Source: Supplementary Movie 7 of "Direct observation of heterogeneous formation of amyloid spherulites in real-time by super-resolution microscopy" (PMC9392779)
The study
The authors film amyloid aggregation of purified human insulin in a test-tube system, without cells, using a super-resolution method called REPLOM. About 1 in 10,000 insulin monomers carries Alexa Fluor 647. Each labelled monomer that binds gives a spot that is localised and then bleaches. Insulin (5 mg/mL, 0.5 M NaCl, 20% acetic acid, pH about 1.7) is pre-incubated, then imaged by TIRF on poly-L-lysine glass.

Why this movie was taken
It shows the image analysis of one aggregate. The panels are unlabelled; from the methods, top left appears to be the localisations (black dots over a colour map, probably the fitted density), top middle the minimum spanning tree linking them, and top right the area assigned to aggregate (yellow) against background (purple). Below, estimated area (axis 'Size in pixels', ×10^7) is plotted against frame number, 0 to about 290. Position axes have no unit, probably nm. REPLOM exposures were 30 ms, usually 20–40 s apart; the interval and temperature (45, 37 or 32 °C) for this movie are not stated.

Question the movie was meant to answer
How do the shape and area of a single insulin aggregate change over time?

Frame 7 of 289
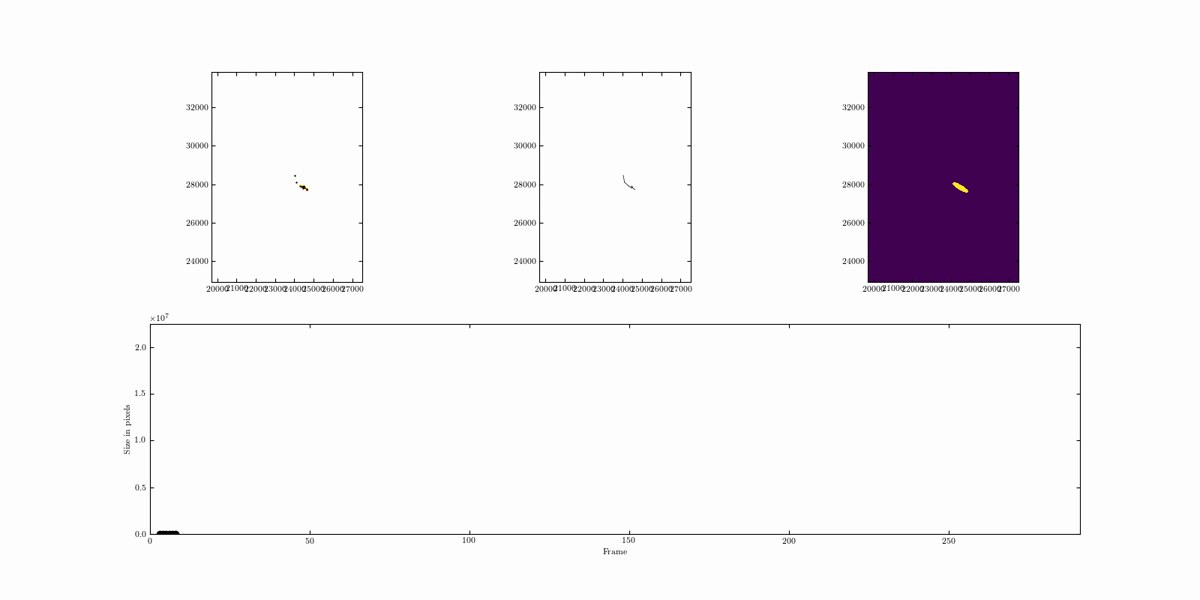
Insulin is assembling here without cells, by its own chemistry. At pH 1.7 in acetic acid the hexamers that store insulin come apart, and in other work the freed monomers partly unfold, occasionally nucleate a cross-β core, and then add to it far faster than new nuclei form. Fibrils elongate at their ends, and existing amyloid can branch or seed more, sometimes building spherulites. Because about one monomer in 10,000 carries Alexa Fluor 647, each localisation records one labelled arrival and stands for thousands of unseen ones. The recording therefore maps where insulin is being added, and asks whether growth is directional or even, and steady or changing in rate.

At present the aggregate is a small seed. A few labelled monomers have bound in a tight cluster, with one or two more lying just off it; the spanning tree links these, but the assigned area leaves the outermost out. That area is a sliver roughly 0.9 µm long if the axes are in nm, and the curve sits almost at zero. The elongated outline could reflect an early fibril or bundle, but so few binding events cannot establish shape. The outlying molecules may mark a sparsely labelled extension or separate adsorption to the glass. Pre-incubation means nucleation probably preceded imaging.

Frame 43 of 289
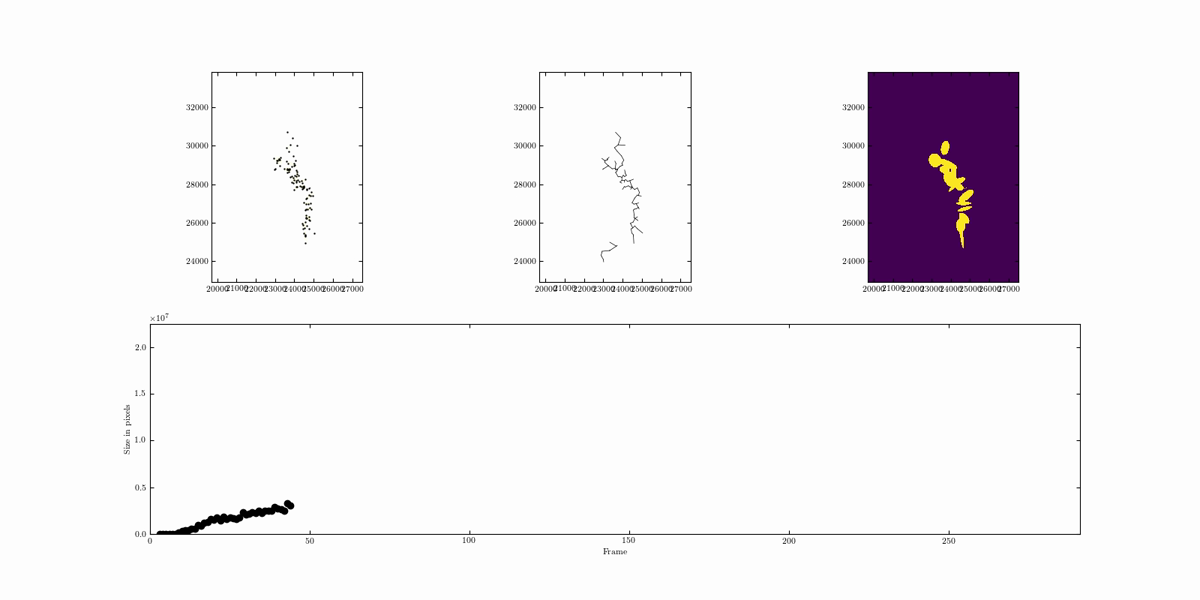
Insulin is now adding mainly along one axis, turning the seed into a curved, elongated aggregate about 6 µm long if the axes are in nm. The seed first lengthens slightly at one end, then by frame 15 reaches past the outlying molecules seen earlier at the other, which supports their marking a sparsely labelled extension. Beyond the first end, a separate segment of the spanning tree appears at frame 24 and joins the main body at 27. That could be a fibril whose middle was unlabelled, or a second seed merging. At frame 42 an arm of about 1.2 µm appears complete in one frame near the other end. Molecules seem to be drawn only once enough of them form a group, so this arm could be a branch or a neighbouring fibril newly linked. Molecules also accumulate along the existing length, probably through secondary nucleation or lateral bundling.

Area rises quickly from about frame 9 to 20, pauses until about 27, then climbs more slowly to roughly 0.3 × 10^7. Small dips and gaps probably reflect re-fitting of sparse points, not dissolution. Another detached segment, first drawn at frame 30, remains outside the assigned area.

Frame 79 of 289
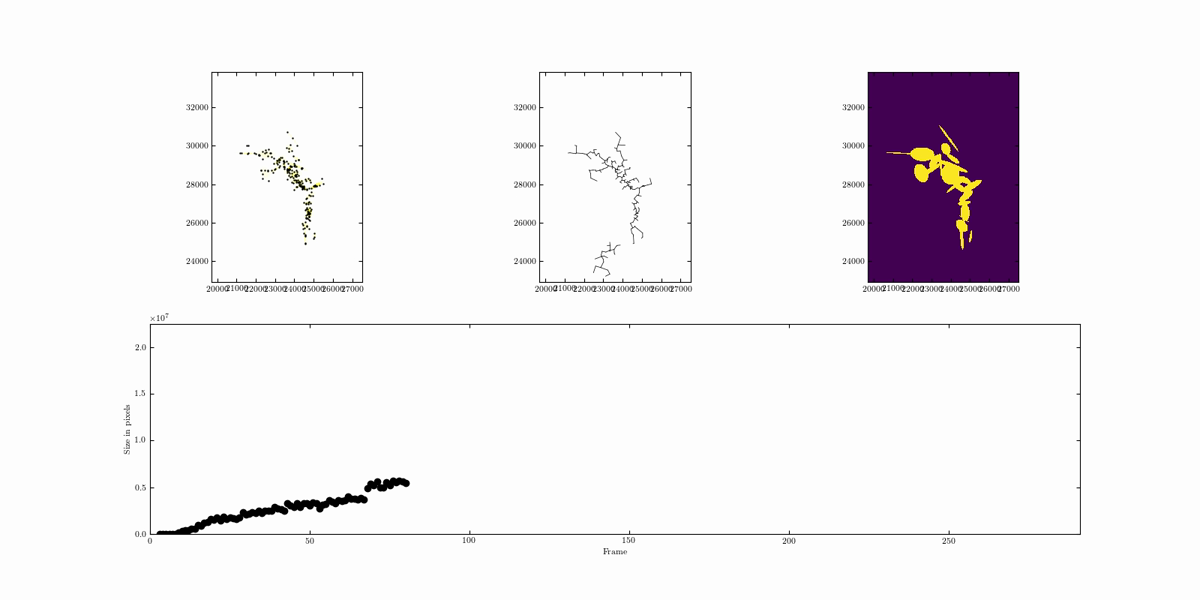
Insulin has switched from lengthening the aggregate to widening it with side branches. Both ends of the long axis stay almost where they were, so the length holds near 6 µm if the axes are in nm. Meanwhile a side arm joins at frame 51, and a long outer branch and a shorter arm on the opposite flank join at 65 and 66, roughly doubling the width. New binding also thickens the central trunk. This fits existing amyloid seeding new fibrils from its sides. But each arm appears nearly whole within one frame, not as an advancing tip, so fibrils that nucleated nearby and were then linked fit as well. The stalled ends may be blocked, or may have grown up out of the TIRF layer.

Area creeps from about 0.3 to 0.38 × 10^7, then jumps to about 0.5 at frame 67 and levels near 0.55. So abrupt a step probably reflects sparse branches being counted at once, not a burst of addition. The detached segment more than doubles its spread and branches but remains excluded, so it may be a separately seeded aggregate or an extension with an unlabelled gap.

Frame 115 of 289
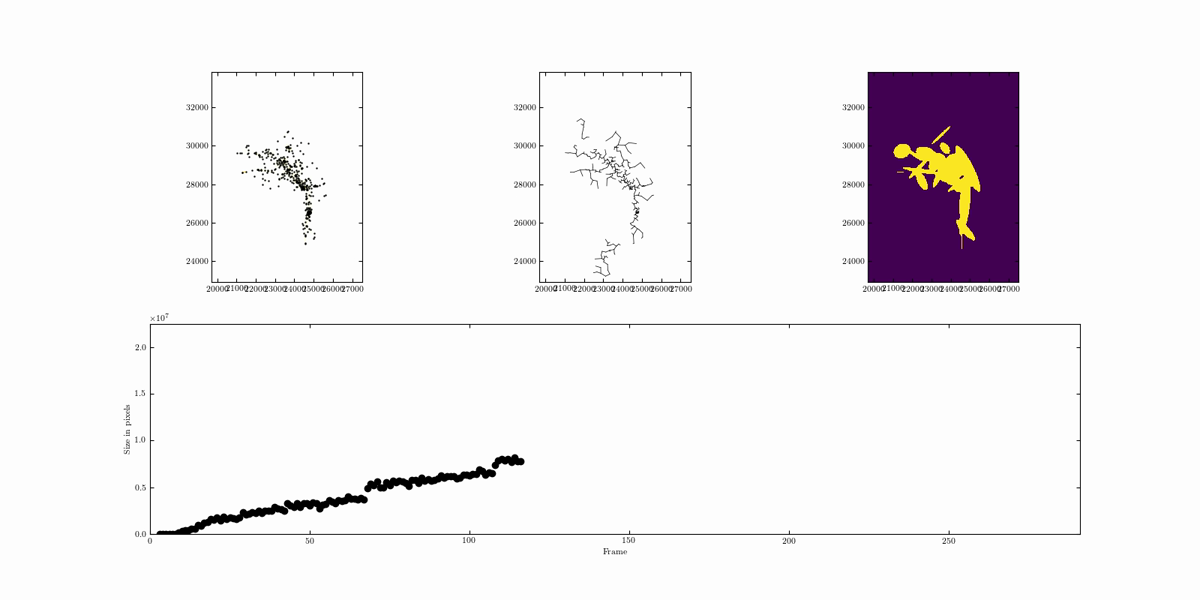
Insulin is now filling out the branched half of the aggregate while the unbranched stem stays narrow, so growth has become lopsided. The stem's tip does not advance, and its binding sites only fill in slightly, merging separate patches of assigned area into a more continuous band. In the branched half, the side arm reaches further outward by frame 103, and short branches join on the opposite, convex flank by 109. This fits side-seeding from existing amyloid: more fibril surface offers more places to start branches, producing a fan rather than an even sphere. Overlapping fibrils settling there could look the same.

Area rises slowly from about 0.55 to 0.65 × 10^7, steps to about 0.8 near frame 108 as the flank branches join, then levels. As at frame 67, sparse branches crossing the linking threshold probably cause the step; the assigned lobes are refitted repeatedly, so their outlines are unreliable. The older detached segment has nearly stalled, while a new one appears beyond the branched end by 115, as yet uncounted.

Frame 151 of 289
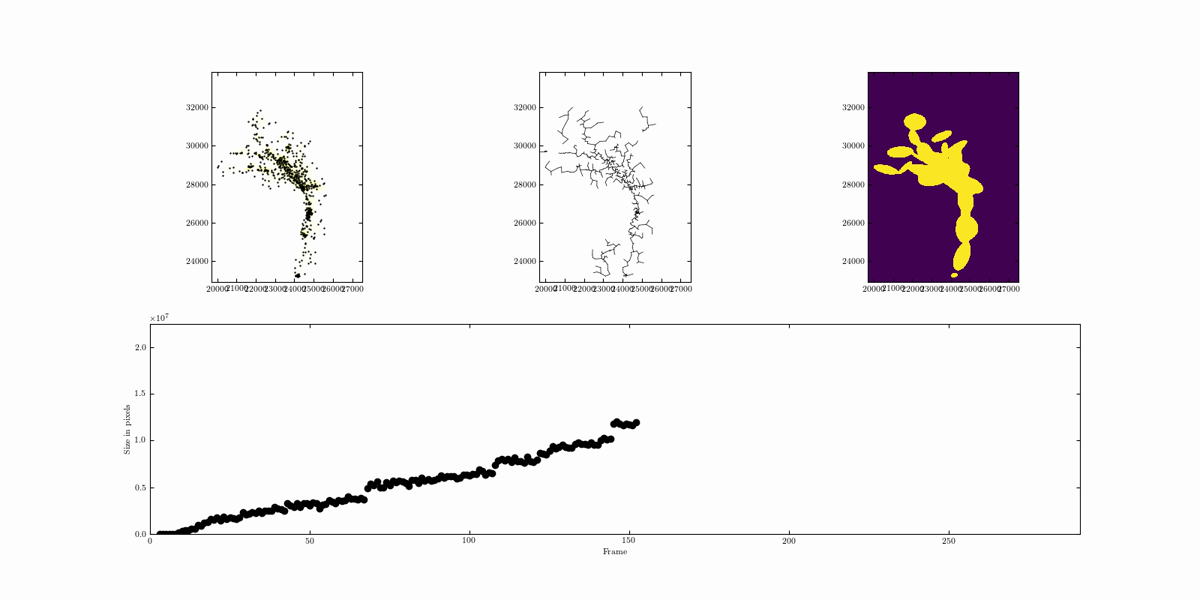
Insulin is now being counted over a longer and wider structure, largely because separate growth zones are being linked. The stem's reach, unchanged since about frame 43, increases by about 1.7 µm in two jumps, if the axes are in nm. At 117 a small detached segment with a tight cluster appears beyond the tip. At 120 a chain about 1 µm long joins the stem in one frame, and at 123 it meets that segment at the edge of the plotted region. Because the outer piece was there before the bridge, this looks more like a separate fibril or seed being connected than a tip that resumed growing. Stop-and-go elongation, known from other amyloids (PMC10100569), with unlabelled gaps is still possible. The tight cluster could be a growth site or one dye localised repeatedly.

At the branched end, a further extension of the side arm joins at 140 and the segment first seen at 111 joins at 143, widening the fan. Area rises from 0.8 to about 0.97 × 10^7 by 133, nearly levels, then jumps to about 1.2 near 144, probably through this linking. Averaged over the steps, area grows about one and a half times as fast as in the previous interval, and recorded binding also quickens. That is expected if more fibril surface and ends offer more places to add, and monomer is probably not yet limiting. Newer detached segments beyond the fan remain uncounted, as does the older one beside the stem.

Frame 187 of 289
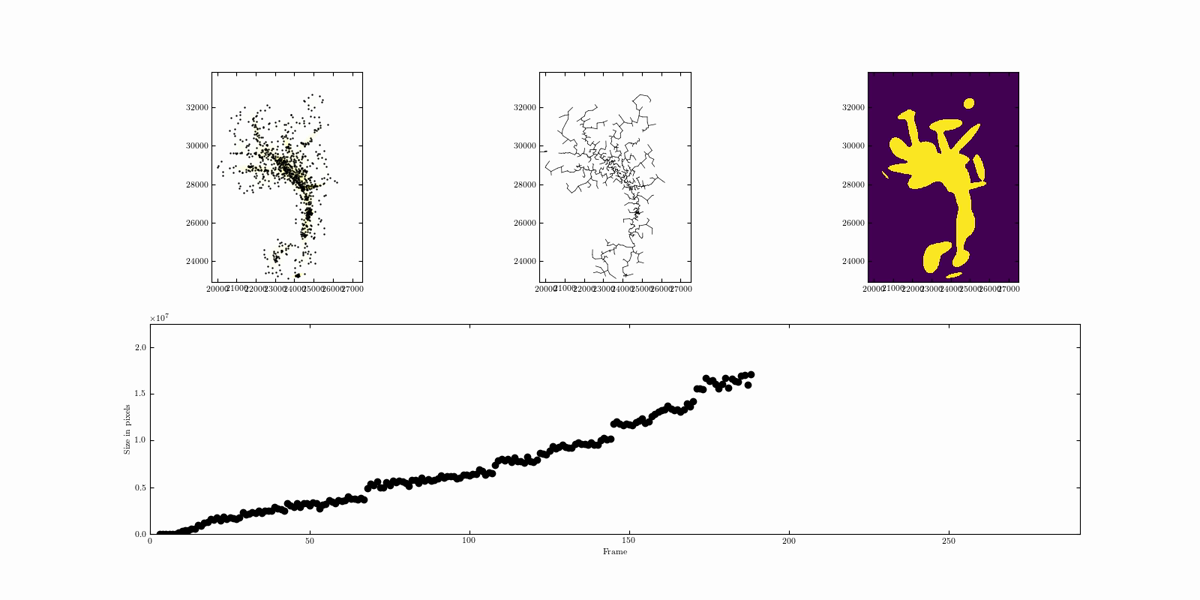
Separate insulin growth zones are now being linked into one aggregate. Two segments beyond the fan join by frames 160 and 166, and one of these branches extends further outward at 176. The older detached segment beside the stem grows only slightly, but at 169 a short chain of binding events bridges it to the stem, near where the stem's tip used to be, and the whole segment is counted at once. It had been growing and branching apart since frame 30, so it may be a second seed meeting the first, though an originally continuous but unlabelled fibril remains possible. Elongated, asymmetric insulin aggregates in later work were judged consistent with several nucleation sites (PMC10897458).

Area climbs from about 1.2 to 1.4 × 10^7 by frame 169, steps to about 1.65 by 174, then fluctuates around 1.6–1.7. The steep part includes insulin deposited earlier and only now counted, so it need not mean faster addition. Molecules still accumulate in the fan, consistent with continued side-seeding or bundling; its changing lobes mostly reflect refitting.

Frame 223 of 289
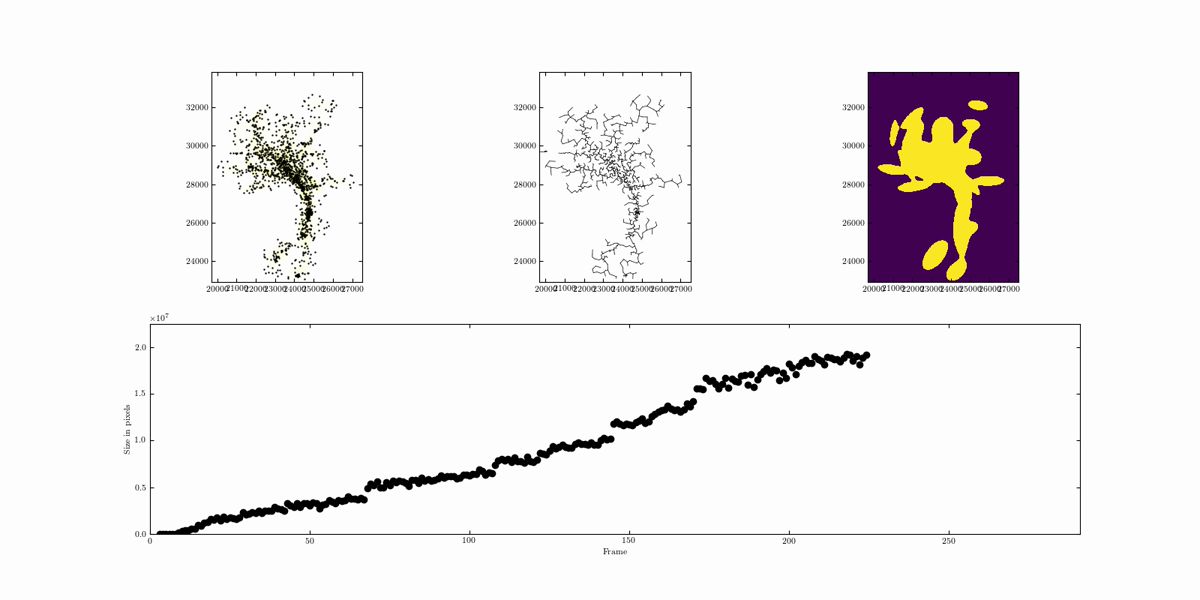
Insulin is now mostly filling in the existing aggregate, with little new outward growth: about nine-tenths of the new links fall within the footprint already occupied, against about two-thirds in the previous interval. The clearest extension is a branch on the convex flank, where the fan meets the stem: new binding events carry its tip out by nearly 1 µm by about frame 211, if the axes are in nm. The fan's outer edge also gains a short extension by 199. Elsewhere molecules join regions already counted, thickening the fan, probably through bundling or short side-seeded fibrils, while the stem's length and the segment beside it barely change.

Area climbs from about 1.7 to 1.88 × 10^7 by frame 208, then nearly levels around 1.9, without a large linking step. This is the first clear slowing of the footprint, at roughly half the previous pace. Recorded binding does not slow with it: new localisations appear at least as fast as before. So monomer is probably not running low; binding within or above covered area simply adds nothing to a two-dimensional measure. Crowding of outward-facing tips could add to the effect. The fan's shifting lobes remain refitting.

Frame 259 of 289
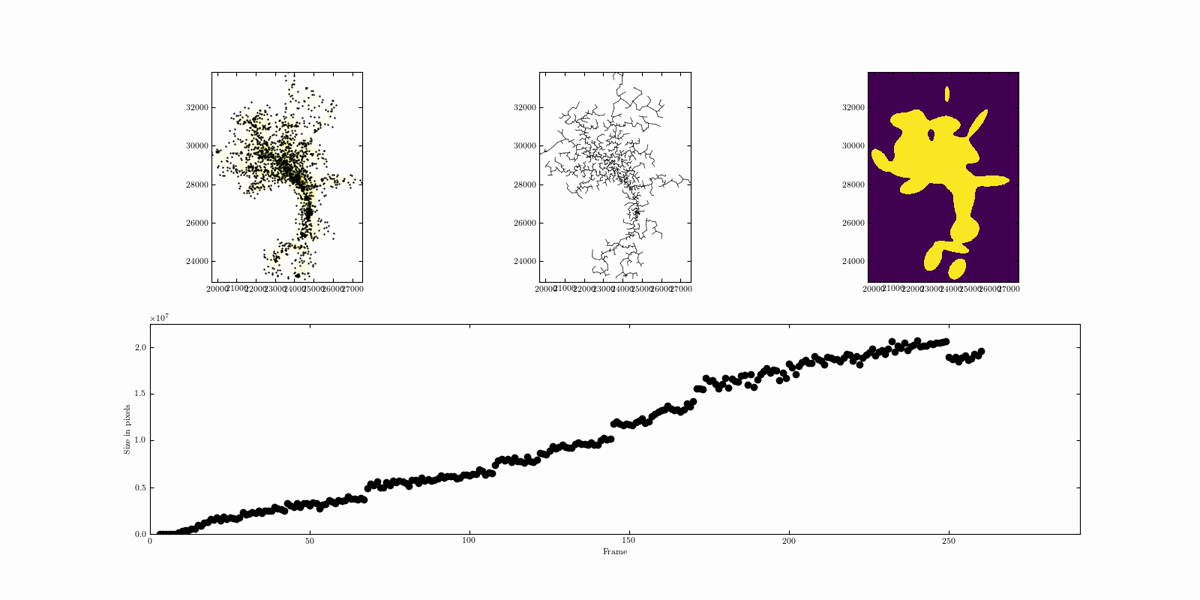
Insulin is extending the fan outward again while the existing aggregate keeps filling in. Beyond the fan, a sparse line of binding events reaches the edge of the plotted region at frame 244, is bridged to the fan by a second chain at 250, and is counted soon after, a gain of about 1 µm if the axes are in nm. On the opposite edge of the fan, a chain links an older compact cluster by 252. So addition at the outer edge continues while binding overall stays at least as fast as before, and tip crowding can be only partial.

Area rises from about 1.9 to 2.05 × 10^7 by frame 248, drops to about 1.88, then partly recovers to 1.95. The drop is not dissolution: at 248 the stem's outer part and the segment beside it detach from the main tree as one intact piece, drop out of the counted molecules, and are rejoined at 259. The cut falls where the stem's tip stood before frame 120. So the later stem extension and the neighbouring segment are better connected to each other than to the old stem, which strengthens the case for a second seed or fibril there.

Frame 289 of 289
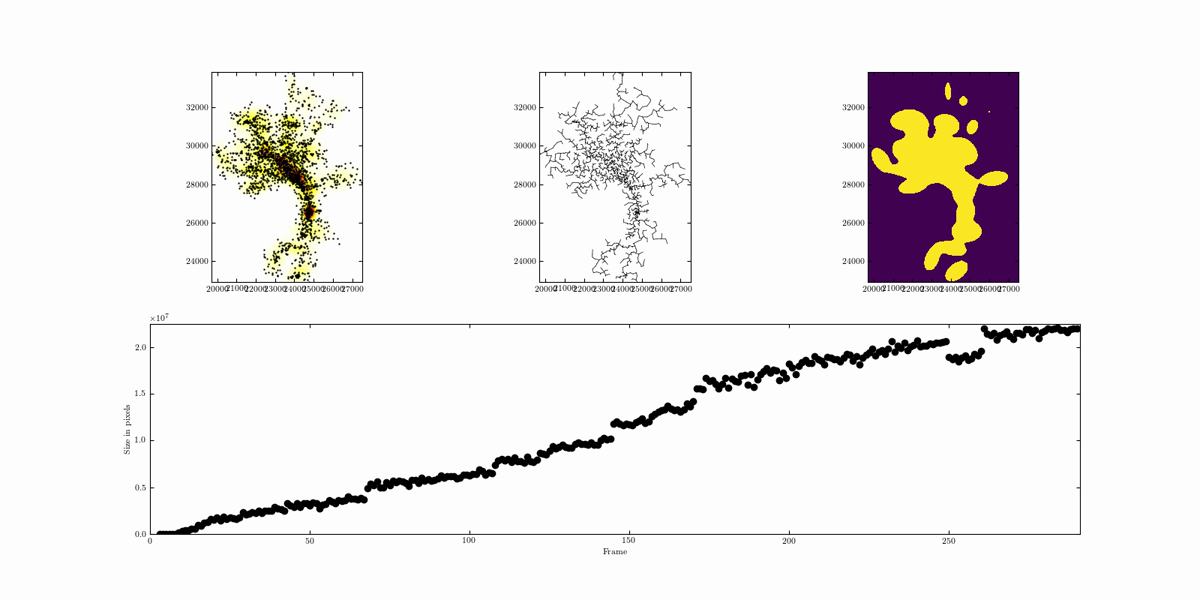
Insulin is now mostly thickening the existing aggregate, and outward growth is confined to sparse fringes. A thin branch beyond the fan gains a few binding events by about frame 274, and the convex-flank branch gains an offshoot about 1 µm long at 277, if the axes are in nm, while the stem keeps its reach. The final density map is highest along the trunk where it opens into the fan and at one compact spot in the stem. That fits the old axis collecting insulin longest through bundling or side-seeding, though the spot could be one dye localised repeatedly.

Area jumps from about 1.95 to 2.2 × 10^7 at frame 260 as the detached end is counted again, dips to about 2.1, then creeps back to 2.2. Beneath these steps, area grows more slowly than at any time since frame 110, without reaching a clear plateau. Recorded binding still shows no slowing, so the flattening comes mainly from new insulin landing within area already covered, perhaps with crowding at the edge; low monomer is not supported. The aggregate ends as a one-sided, branched fan on a narrow stem, not an even sphere.

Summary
Purified insulin assembles here without cells. In other work, acid frees insulin monomers, which partly unfold and add to amyloid far faster than new nuclei form. Each localisation marks one rare labelled monomer among thousands unseen. A seed about 0.9 µm long at frame 7 (if the axes are in nm) lengthens at both ends into a curved axis of about 6 µm by frame 43. Both ends then hold while side branches join by frame 79, and one half widens into a fan, probably through seeding from existing fibrils. The stem gains reach at 120 and 123, when a chain and then a separate segment are linked to its tip. A detached segment beside it, drawn from frame 30, is bridged and counted at 169. Later binding mostly fills in the trunk and fan, with sparse outward extension. The aggregate ends as a one-sided, branched fan on a narrow stem. Many branches appear whole in one frame, so nearby fibrils being linked could account for some of them.

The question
The movie answers this partly. Shape is fairly clear: a compact seed (frame 7) becomes an elongated axis (43), then a branched form (79), then a lopsided fan on a stem (151–289), so growth is directional, not evenly radial. Later work describes insulin spherulites that grow in this anisotropic way, with a dendritic, fibril-like part and a branching part (PMC12079458). Area rises from near zero to about 0.55 × 10^7 at 79, 1.2 at 151, 1.9 at 223 and 2.2 at 289. It rises fastest at about 115–185, then slows without a clear plateau. Recorded binding does not slow late; new insulin mostly lands within area already covered. The detailed rate is uncertain: steps near 67, 108, 144, 170–174 and 260, and the drop at 248, reflect groups being linked or unlinked. Similar steps occur in Supplementary Movie 8, in a rounder aggregate. With no stated interval or temperature, and one aggregate, no real rate or general rule follows.

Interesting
1. Branching concentrates at one end while the stem stays narrow (79–289). This could mean polar fibrils, or side-seeding that reinforces itself. The asymmetry is clear; its cause is not. Compare many aggregates, and image in three dimensions to check for growth above the TIRF layer.

2. Footprint and binding separate late: area flattens after about 190 while localisations keep arriving at least as fast. The aggregate is probably densifying, or growing upward within the TIRF layer, and is not starved of monomer. Confidence is moderate, because dots overlap and a dye may be localised more than once. Count raw localisations against area, and measure height.

3. The stem's outer part and the segment beside it may be a second seed. A detached piece lay beyond the tip before the stem reached it (117–123), the side segment grew apart until 169, and at 248–258 both detach as one piece exactly at the stem's old tip. One "aggregate" could thus have several origins, as later work suggests for anisotropic insulin aggregates (PMC10897458). Confidence is moderate that they grew separately, low that they began separately, because labelling is sparse. Mix differently labelled seeds, then check the junction by electron microscopy.

